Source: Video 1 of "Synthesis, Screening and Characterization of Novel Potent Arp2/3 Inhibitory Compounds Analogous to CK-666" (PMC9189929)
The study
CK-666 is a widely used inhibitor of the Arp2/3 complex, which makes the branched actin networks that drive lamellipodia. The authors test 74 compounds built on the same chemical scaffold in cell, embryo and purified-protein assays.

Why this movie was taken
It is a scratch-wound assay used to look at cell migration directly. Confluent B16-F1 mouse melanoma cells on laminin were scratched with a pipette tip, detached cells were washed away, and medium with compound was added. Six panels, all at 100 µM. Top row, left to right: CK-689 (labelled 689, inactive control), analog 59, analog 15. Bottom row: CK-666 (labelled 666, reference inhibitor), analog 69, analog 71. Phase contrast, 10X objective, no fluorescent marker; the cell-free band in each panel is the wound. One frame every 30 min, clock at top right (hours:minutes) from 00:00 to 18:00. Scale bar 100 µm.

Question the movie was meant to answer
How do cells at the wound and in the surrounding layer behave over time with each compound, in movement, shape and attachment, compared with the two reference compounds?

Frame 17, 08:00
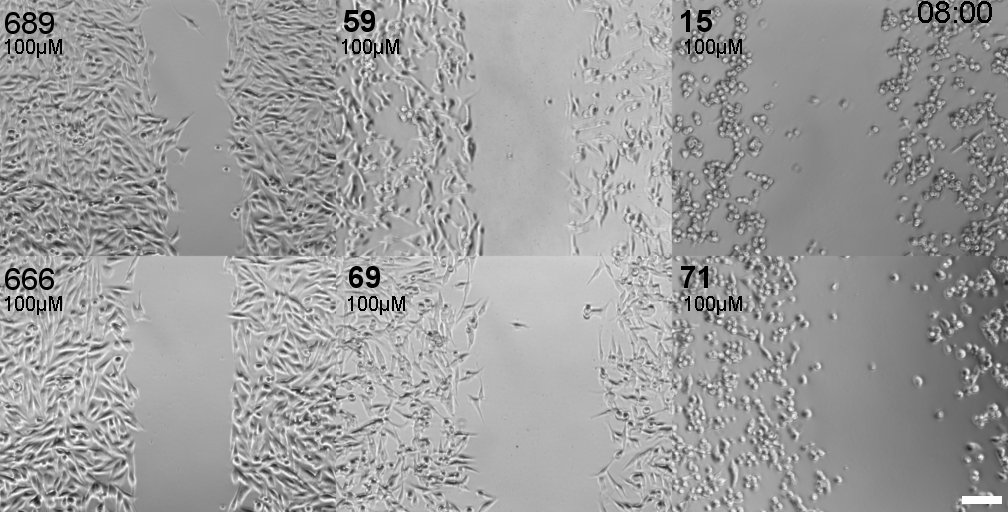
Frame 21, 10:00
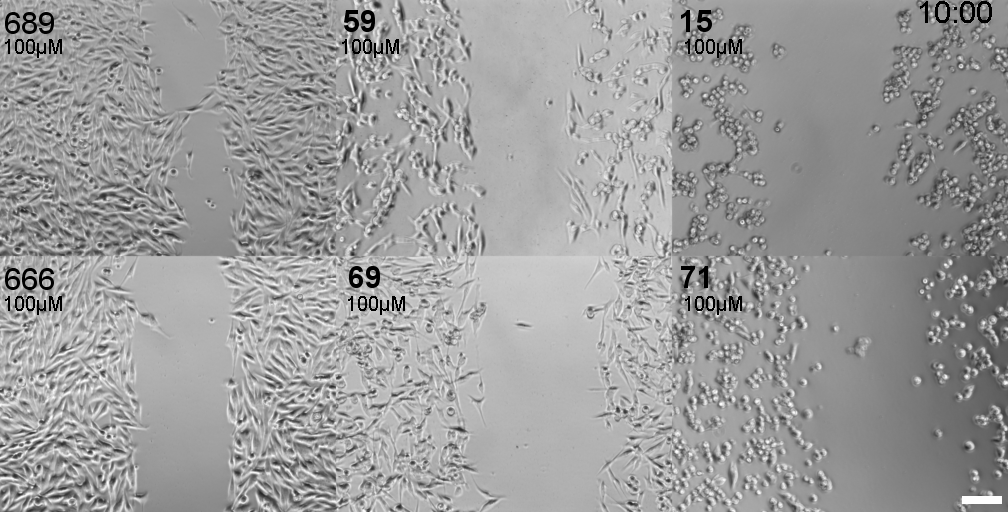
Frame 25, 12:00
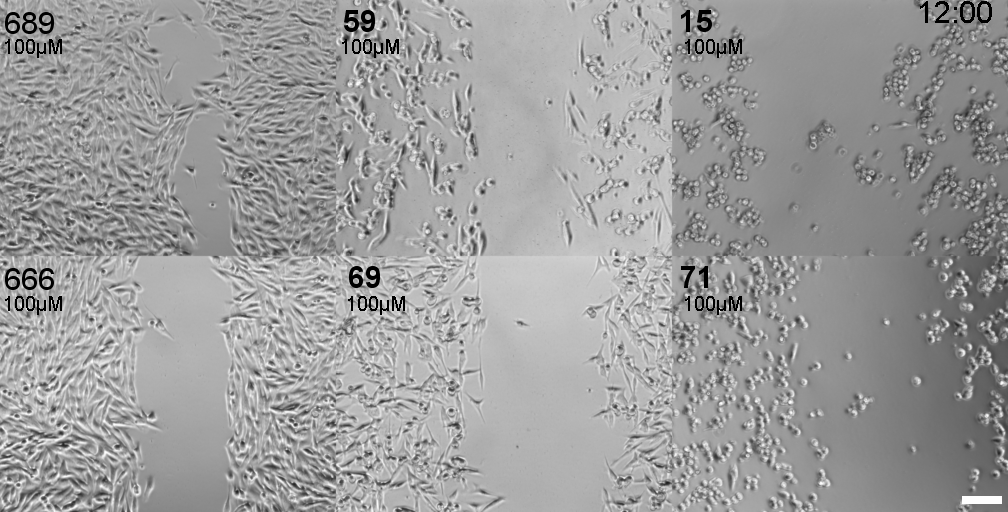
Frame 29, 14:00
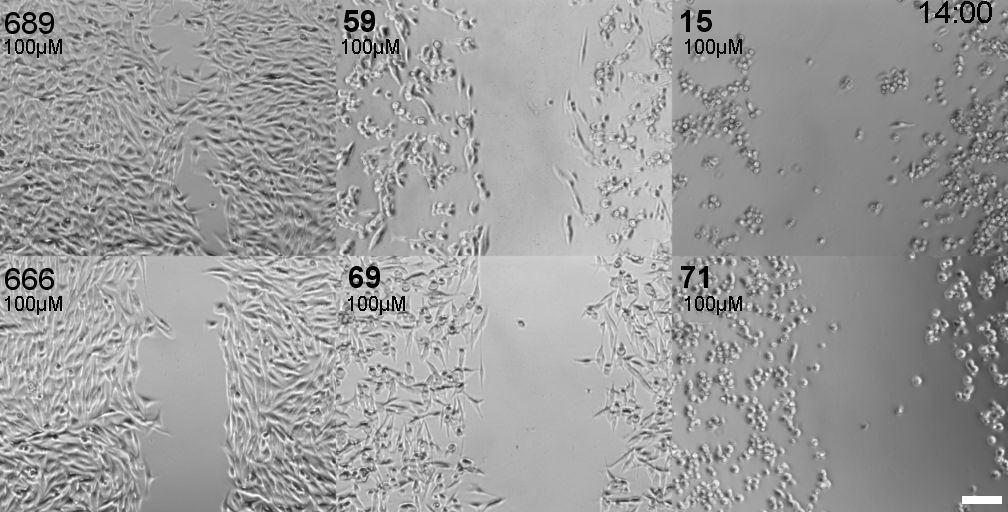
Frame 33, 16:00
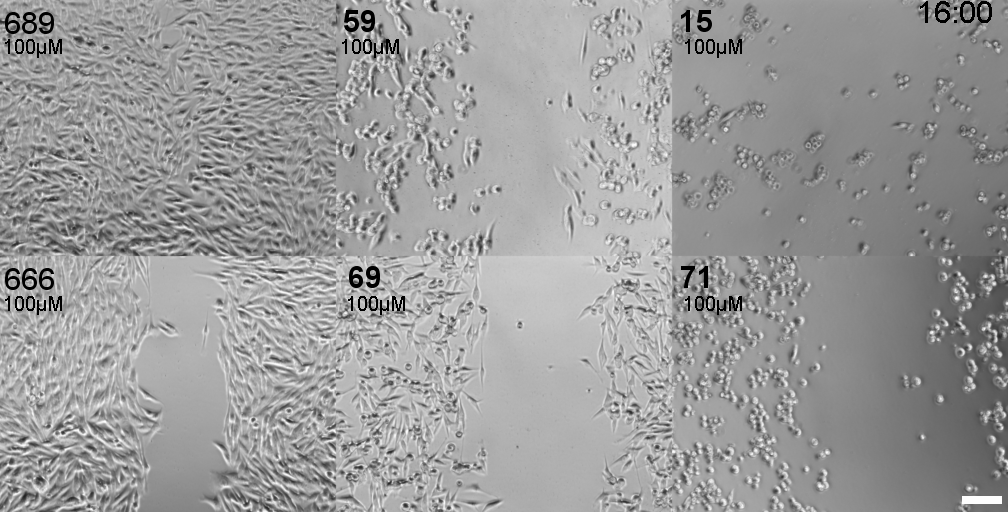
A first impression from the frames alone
The 59 layer opens from inside into holes and strands while its wound margin stays pinned, resembling dewetting. Seen: after good early spreading, gaps appear behind the left margin from about 07:00 to 08:00 and enlarge. Cells gather into strands and then clumps, yet the margins hardly retreat and long spindles persist along them, mostly parallel to the right edge, to 18:00. Established: a cell layer can dewet when contraction and cell-cell cohesion exceed grip on the substrate. Inference: failure starts where cells pull on neighbours all round, while edge cells are spared by free space, weaker contact or stronger adhesions. This is unexpected for B16-F1 cells, which form few stable junctions. Uneven toxicity is an alternative.

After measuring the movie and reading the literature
Drugged melanoma layer opens into gaps and clumps
In one filmed field, a sheet of mouse melanoma cells given a high dose of compound 59 spreads for about six hours and then opens into gaps and clumps; one of its two sides opens behind the wound edge first, but that edge breaks up later, and the film cannot tell pulling between cells from slow rounding.

The tests that would decide the mechanism (myosin inhibition, force measurement, a death marker) cannot be run on this film, and there is one field of 59 at 100 µM. What follows is what is seen.

The melanoma layer under 59 spreads well to 06:00 and then comes apart. Cell cover falls from 0.59 to 0.48 by 18:00, while the two reference panels keep filling. Empty spots inside the layers rise from 4 to 21. Strands and then rounded clumps are clear by eye, and there is no drift or jump.

The claim that it opens from inside holds early, in 1 of 2 layers. On the left, the interior loses more cover than the edge between 06:00 and 08:00, in 9 of 9 analysis settings, 8 of them clear of zero. By 18:00 the order is reversed in 9 of 9. The right layer shows no consistent order. So the left margin is not pinned; it fails later. One of two holes followed is partly re-covered. About 4-5 spindles at the right edge do last to 18:00, but edge spindles also occur with 69, which has no net opening. Across gap-forming or rounding panels, 3 of 10 layers show an early interior-first signal.

The cause stays open. I favour slow, uneven rounding with touching cells gathering into clumps (about 60%). The paper names rounding for 59; 71 at 25 µM gives the same holes and strands, and there 2 of 2 free spindles round without a sheet around them. Against this, free spindles at the right edge of 59, and at 25 µM, do not round. Contractile tearing, shown for smooth-muscle sheets, keeps about 25%: flow around the holes was outward in 8 of 11 steps for one and 5 of 11 for the other, almost all within the random range, and that test is weak.

The source paper reports rounding then detachment, and its Figure 2E curve for 59 at 25 µM flattens after 12 h. Its viability test ended at 4 h, before the collapse, so it does not exclude late toxicity. In the passages and figure I read, the place where gaps begin is not described. What is left as new is a description in one field, of a drug effect that is otherwise already reported.

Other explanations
1. Contractile dewetting or tearing (about 25%, could act with rounding). FOR: spread phase, then holes bordered by strands, as in contractile smooth-muscle sheets; early left interior loss; lasting right-edge spindles; around hole B the flow in the 15-25 px ring is outward in 8 of 11 steps, one (1.80) above the random range. AGAINST: around hole A it is outward in 5 of 11 steps; 21 of 22 steps lie within the random range -1.41 to 1.33 px/frame; hole A partly re-covers; left margin fails later; right layer shows no order. The flow test is weak: 1 of 6 readings in its known closing-wound control had the wrong sign.
2. Chance gap position explains the left-only order (about 50%, not exclusive). FOR: only 29% of the left layer lies within 45 px of the margin; 3 of 10 layers overall. AGAINST: 8 of 9 settings exclude zero at 08:00, although blocks in one field are not replicates.
3. Delayed toxicity or a metabolite as the cause of rounding (about 40%, not exclusive). FOR: viability was measured at 4 h only, about 90% for 59 (Fig. 2C), before the opening at 06:30-07:00. AGAINST: cells still move and some stay elongated; no death marker.
4. Edge alignment common to these inhibitors: edge spindles also occur with 69 at 100 µM, which has no net opening (empty area 0.18 at 06:00, 0.20 at 18:00, though up to 11 small empty spots). This weakens spindles as a sign of dewetting.
5. Imaging artefact: no drift, no splice; unlikely.

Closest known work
PMC9189929 (source; passages, Figure 2 and supplement opened): same movie; rounding and detachment reported.
PMC10008632 (passages opened) is the nearest on mechanism: smooth-muscle sheets open contractility-driven holes, retract and form clusters, delayed by blebbistatin. Same: holes to clumps. Different: outward motion and myosin dependence were shown there; no drug onset.
PMC8514103 (passages opened): RAS-transformed epithelial islands dewet after adhesion loss; ROCK or myosin inhibition prevents it. Different: whole-island retraction of confined epithelium.
PMC13290391 (passages opened): higher traction at the edge and stress in the bulk of a migrating monolayer; no collapse.
PMC13469578 (abstract in search only): model of spontaneous holes; not opened.
Left as new: only the description, in one field, of late gaps and clumps with some lasting edge spindles under 59. Searches found no matching report.

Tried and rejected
Fixed-threshold mask hid gaps on the right; replaced by a contrast-normalised one. Alignment angle rejected: it reads 0.9 even for round cells at 00:00 because of shading. Optical flow is too weak at 30-min steps to settle dewetting. Rows with any cell in the outer 20 px of the 06:00 margin fall 0.98 to 0.80 (left) and 0.95 to 0.70 (right), more than deeper strips on the right (0.96 to 0.87 at 70-90 px), which counts against edge sparing there. Interior-minus-edge measure is confounded where the edge is still advancing (59 at 25 µM). My earlier statements that 69 opens no holes, that reference panels in Video 2 lack gaps throughout, and that 59 at 25 µM is not interior-first were too strong and are corrected here. Not run: single-cell tracking, death counts.

